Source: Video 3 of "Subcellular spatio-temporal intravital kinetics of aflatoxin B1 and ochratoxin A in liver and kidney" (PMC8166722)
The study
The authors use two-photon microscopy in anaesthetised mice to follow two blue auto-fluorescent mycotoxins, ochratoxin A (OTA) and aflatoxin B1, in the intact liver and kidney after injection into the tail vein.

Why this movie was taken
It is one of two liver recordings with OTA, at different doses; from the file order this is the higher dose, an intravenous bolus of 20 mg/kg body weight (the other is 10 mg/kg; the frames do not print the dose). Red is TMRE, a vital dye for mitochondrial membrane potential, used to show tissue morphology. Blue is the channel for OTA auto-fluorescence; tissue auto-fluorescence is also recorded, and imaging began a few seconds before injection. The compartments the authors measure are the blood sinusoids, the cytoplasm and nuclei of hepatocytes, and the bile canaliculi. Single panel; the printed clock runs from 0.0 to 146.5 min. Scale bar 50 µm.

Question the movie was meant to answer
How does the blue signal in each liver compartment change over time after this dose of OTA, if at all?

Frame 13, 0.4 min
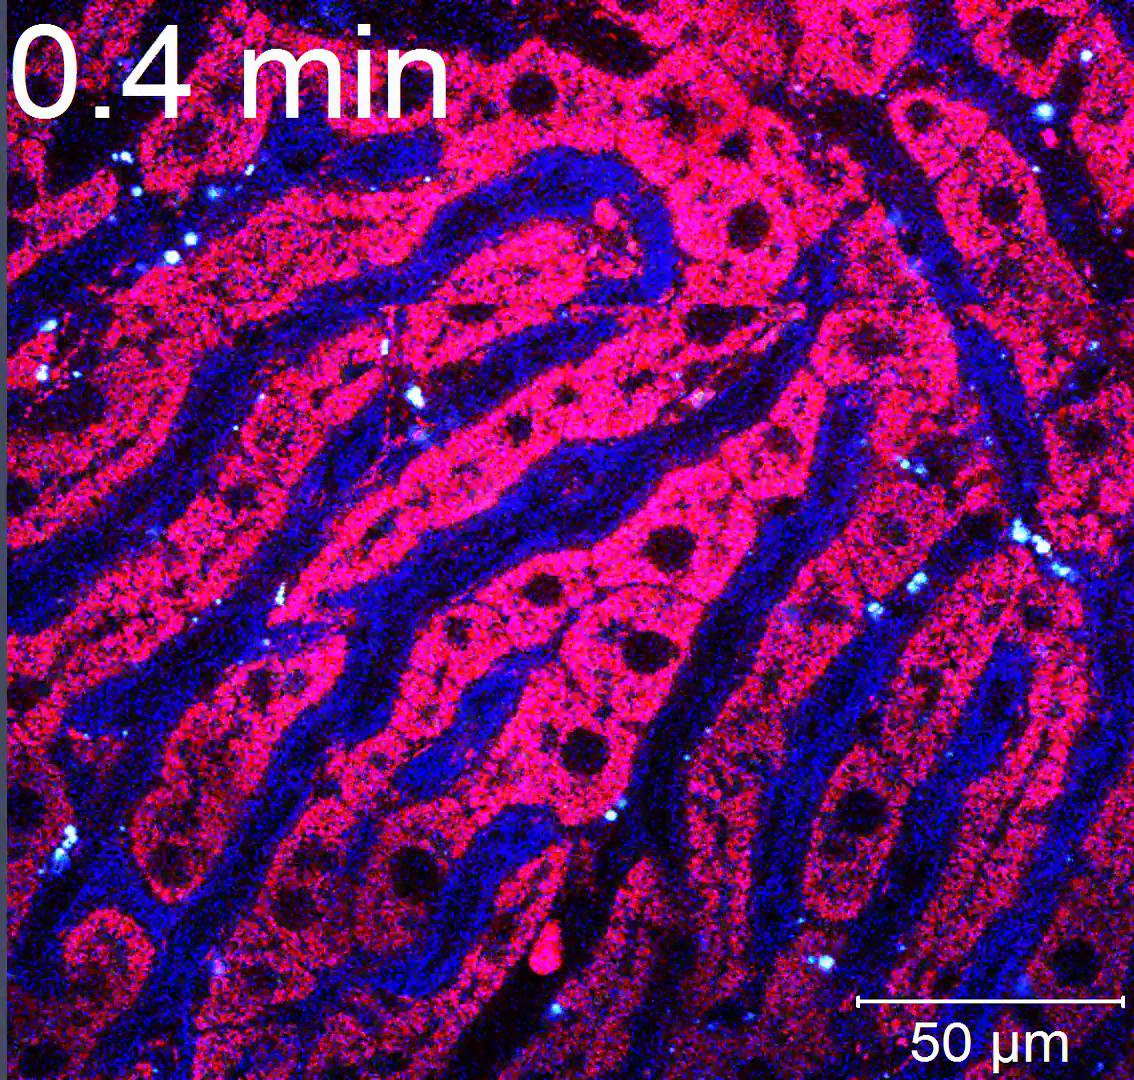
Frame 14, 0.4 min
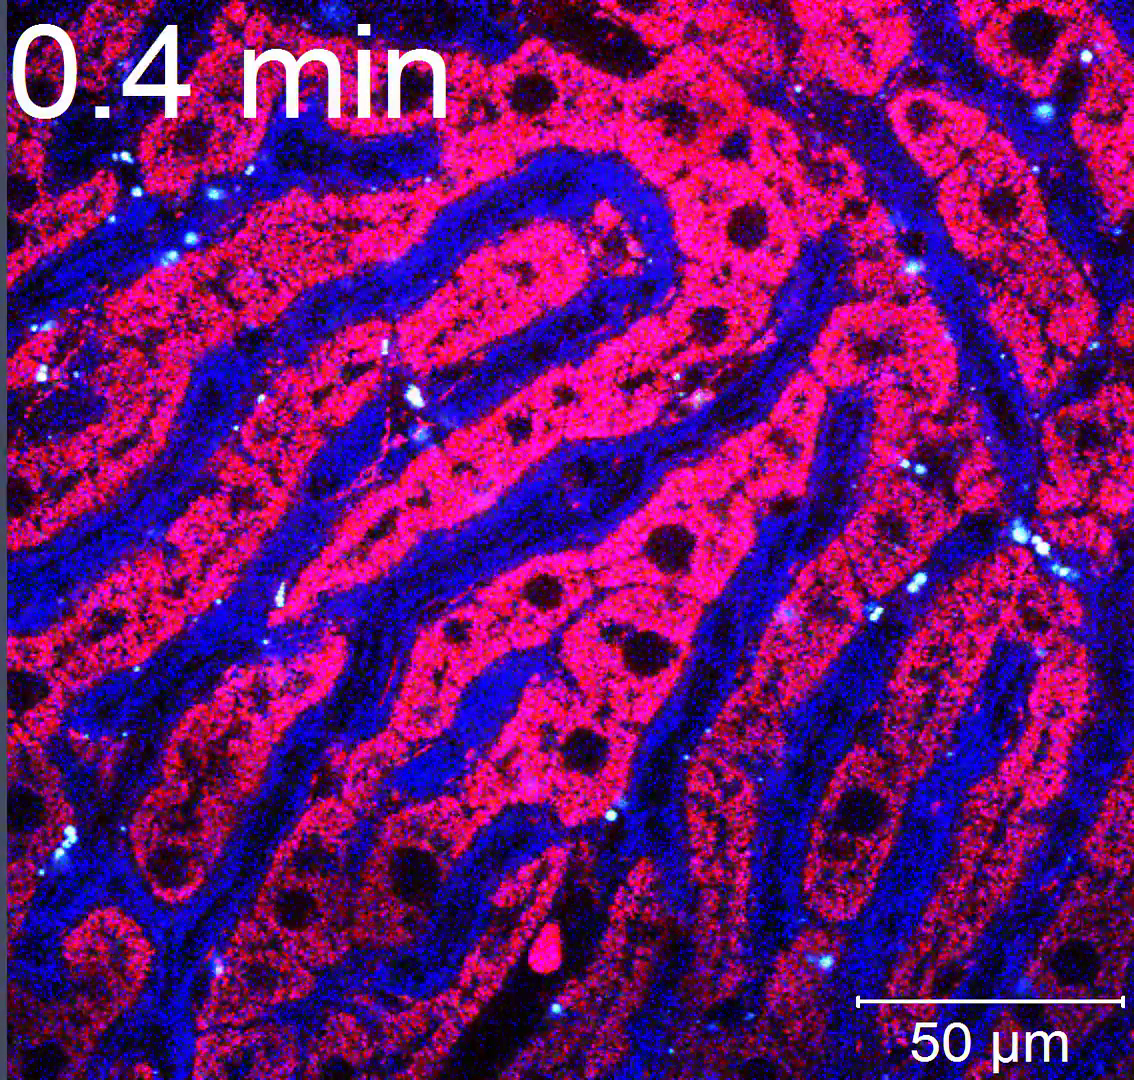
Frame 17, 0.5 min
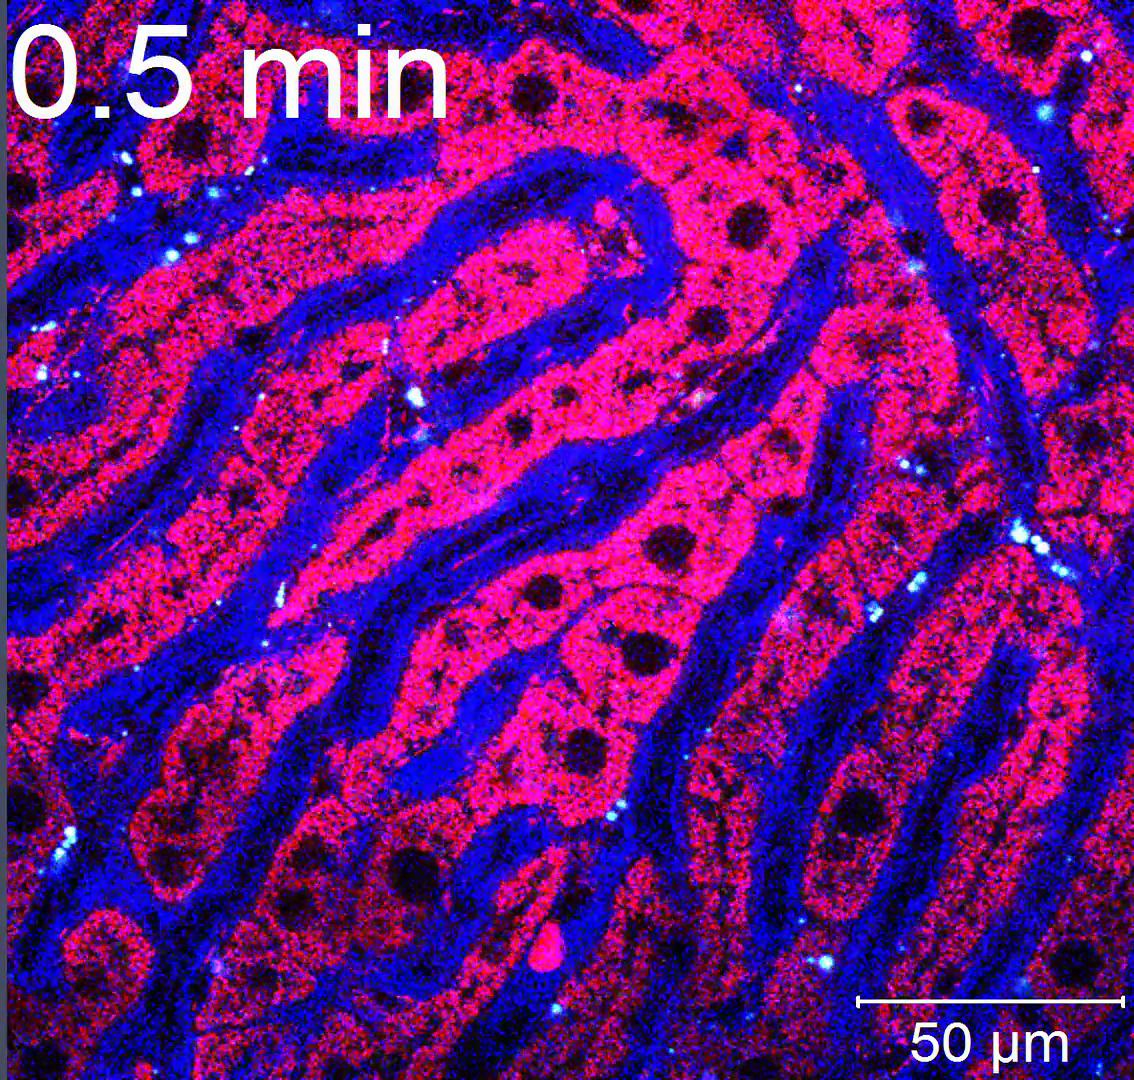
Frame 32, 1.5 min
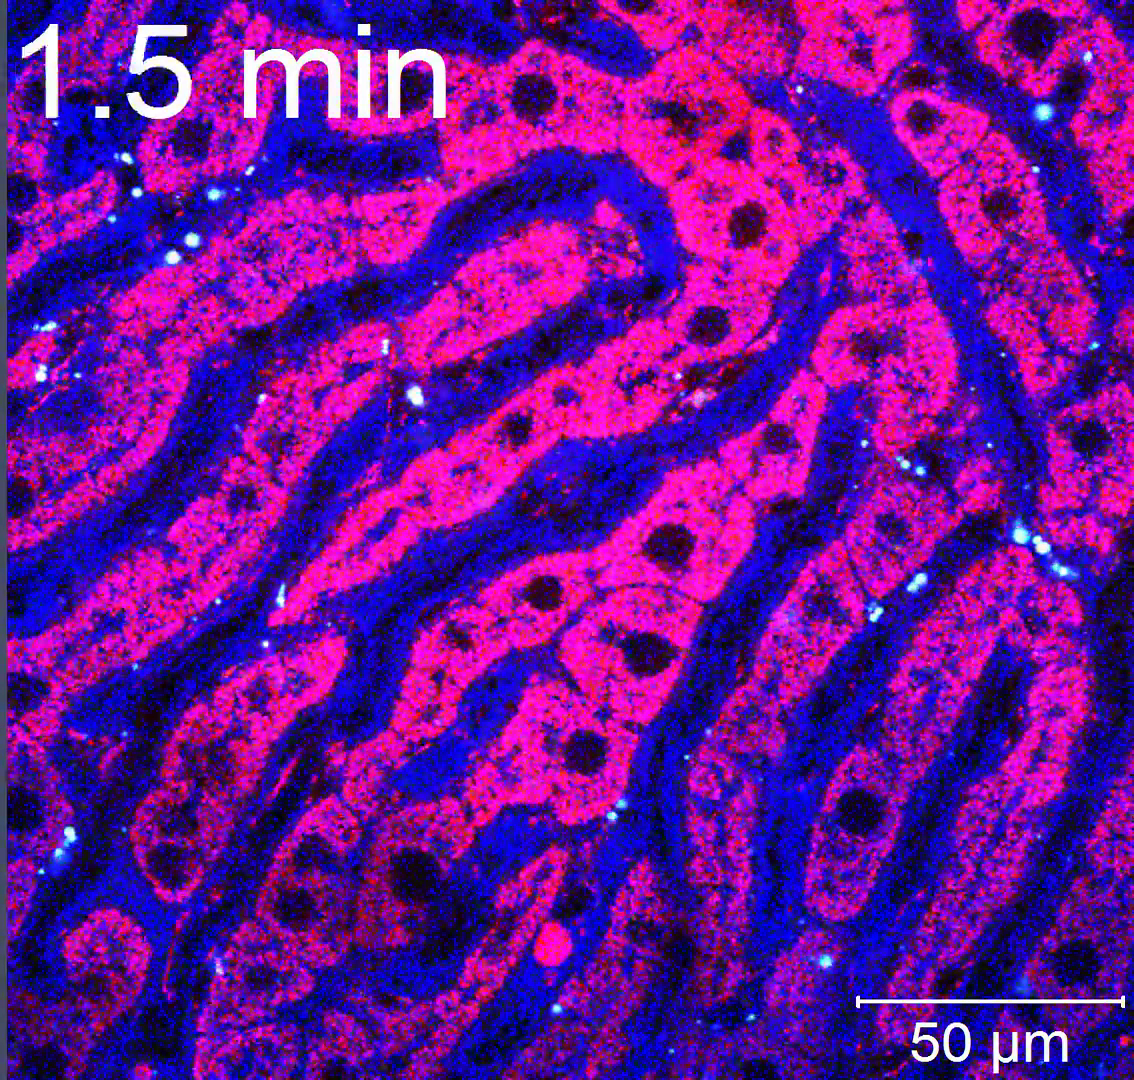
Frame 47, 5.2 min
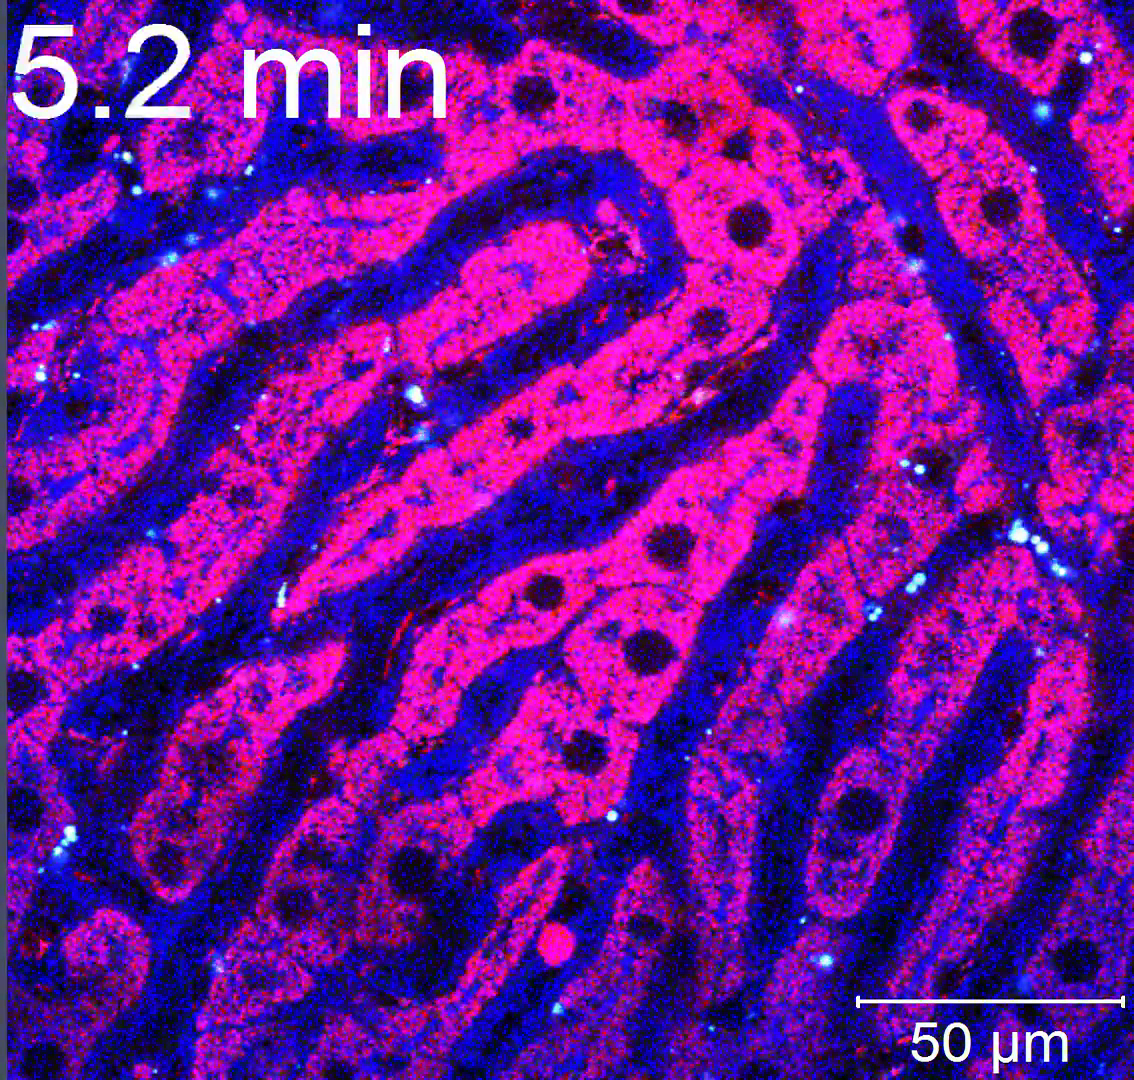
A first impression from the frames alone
OTA enters hepatocytes in a short burst, then uptake stops rising while blood stays loaded; this may be the excess over albumin capacity. Seen: sinusoids fill at about 0.4-0.5 min, cytoplasm rises from about 0.4 min and levels by about 2.5 min, canaliculi outshine cytoplasm from about 2 min and plateau by about 12 min, and blood dips only until about 2.2 min and then holds. Known: OTA binds albumin tightly. Rough calculation from textbook values (plasma about 50 mL/kg, albumin about 0.45 mM, OTA about 404 g/mol): 20 mg/kg confined to plasma would be about 1 mM, above albumin on a one-to-one basis, while 10 mg/kg would be about 0.5 mM, close to it. Inference: the burst, and the visible canaliculi at this dose but not in the lower-dose movie, may reflect a brief unbound excess. Binding and environment also change OTA fluorescence, so blood and cell brightness are not directly comparable as concentration. Extra albumin sites, saturated carriers or a simple fast equilibrium could give the same curve.

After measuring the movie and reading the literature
Brief early burst of toxin enters liver cells
After one large injection of ochratoxin A in one filmed mouse, liver cells brighten within about two minutes and then stop brightening while the blood stays bright; the source paper already plots this and suggests that early toxin not bound to protein gets in, but free toxin was not measured.

The mechanism is untested here: nobody measured free ochratoxin A (OTA), added albumin, or calibrated bound against free fluorescence, and each dose is one displayed mouse. OTA circulates more than 99% bound to plasma protein. The first reader saw a short burst of entry into hepatocytes at 20 mg/kg, then no further rise while blood stayed bright, and suggested that the dose briefly exceeds albumin's capacity.

What is seen. Blood is full by 0.43 min. Cytoplasm reaches half its plateau at 0.79 min and 90% at 1.5 min; its slope falls from 83 units/min to about zero by 2.6 min while blood falls about 20%. All 89 of 89 cytoplasm tiles rise and hold to 20 min, and 54 of 59 canalicular objects brighten, against 3 of 52 controls. Two corrections follow. The cell plateau later falls by about a third while blood stays level. And the 10 mg/kg movie is not blank: 72 of 90 tiles rise, and 30 of 114 candidate canalicular objects brighten transiently, against 1 of 114 controls, in line with Fig. 3c. The repeat is weak: only 44 of 90 tiles hold a plateau there.

What is inferred. A pulse of unbound OTA, gone within a minute or two, explains the shape best. Albumin-knockout mice imaged by the same method support it: with no albumin, OTA leaves blood with a half-life of about 0.22 min into bile; with reduced albumin, cells and canaliculi light up at a dose where wild types show nothing. A fixed blood-cell equilibrium fits only the early minutes, but autofluorescent spots also dim by the end, so bleaching may explain part of the late fall.

Whether 20 mg/kg exceeds albumin capacity is less certain. Cytoplasm and canaliculi rise about 5-fold for a 2-fold dose, blood about 1.5-fold. That fits excess entry better than the paper's saturated canalicular secretion. Against it, blood loses a similar fraction at both doses, slow bile outflow could raise canalicular signal, and albumin brightens OTA.

This is not new. Fig. 3c plots all four compartments at both doses, and the Discussion says that early unbound OTA may enter hepatocytes before binding makes excretion too slow to see. PMC9525345 did the proposed albumin-deficiency test. Only the canalicular argument remains, and it needs more doses.

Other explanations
1. Saturated canalicular secretion (the paper's reason for cell signal at 20 but not 10 mg/kg). Alone it predicts canalicular signal rising less than dose; about 5-fold is seen. Slow bile outflow could rescue it. About 35% as main cause of the dose difference.
2. Protein-free bolus mixing with plasma (the paper's early-phase remark) without exceeding albumin capacity. Same burst, needs help for the steep dose effect. About 25%; overlaps with the best account.
3. Fast blood-cell equilibrium. A linear fit matches the first 12 min (rms 2.7) but predicts 68 against 49 observed in the last 20 min, and the doses need different constants. The rejection is not firm: autofluorescent spots also dim, 218 to 189 at 20 mg/kg and 220 to 177 at 10 mg/kg, so bleaching or focus change may explain part of the late fall. About 20%.
4. Saturated uptake carriers. Predicts less-than-proportional uptake at higher dose; the opposite is seen. About 5%.
5. Display clipping. Affects canaliculi; cannot explain the cytoplasm plateau, which Fig. 3c also shows. Under 5%.

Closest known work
PMC8166722 (opened; source): same movies, curves and early-unbound explanation; lacks the albumin-capacity estimate.
PMC9525345 (opened; nearest independent test): same imaging, 5 mg/kg in wild-type, heterozygous and homozygous albumin-knockout mice; supports higher free fraction driving hepatocyte uptake. Differs: lowers albumin instead of raising dose; no free-OTA measurement or 20 mg/kg dose in the parts read.
PMC9755509 (opened): commentary calling albumin a sponge for OTA.
PMC6162703 (opened, passages): albumins of four species increase OTA fluorescence; rat albumin binds OTA about 30 times less stably than human.
PMC3060340 (abstract only): saturable protein binding of MCPA in human poisoning.
Left as new: only the argument that the roughly 5-fold canalicular rise for 2-fold dose fits excess entry better than saturated export.

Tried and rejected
- Canaliculi absent at 10 mg/kg: rejected, though only 30 of 114 objects pass (1 of 114 controls) and single frames do not show them clearly; Fig. 3c shows the peak.
- Constant-coefficient equilibrium: fits early, fails late, but fading autofluorescent spots leave room for bleaching.
- Kidney glomerular ROI, to see whether the vessel plateau rises after the second dose: inconclusive, the ROI mixed tissue and drifted down.
- Brightness as concentration across movies: not used; gain and binding-dependent fluorescence unknown.
- Clipping or duplicate frames as cause of the cytoplasm plateau: rejected.
- Photobleaching of the late phase: could not be excluded.

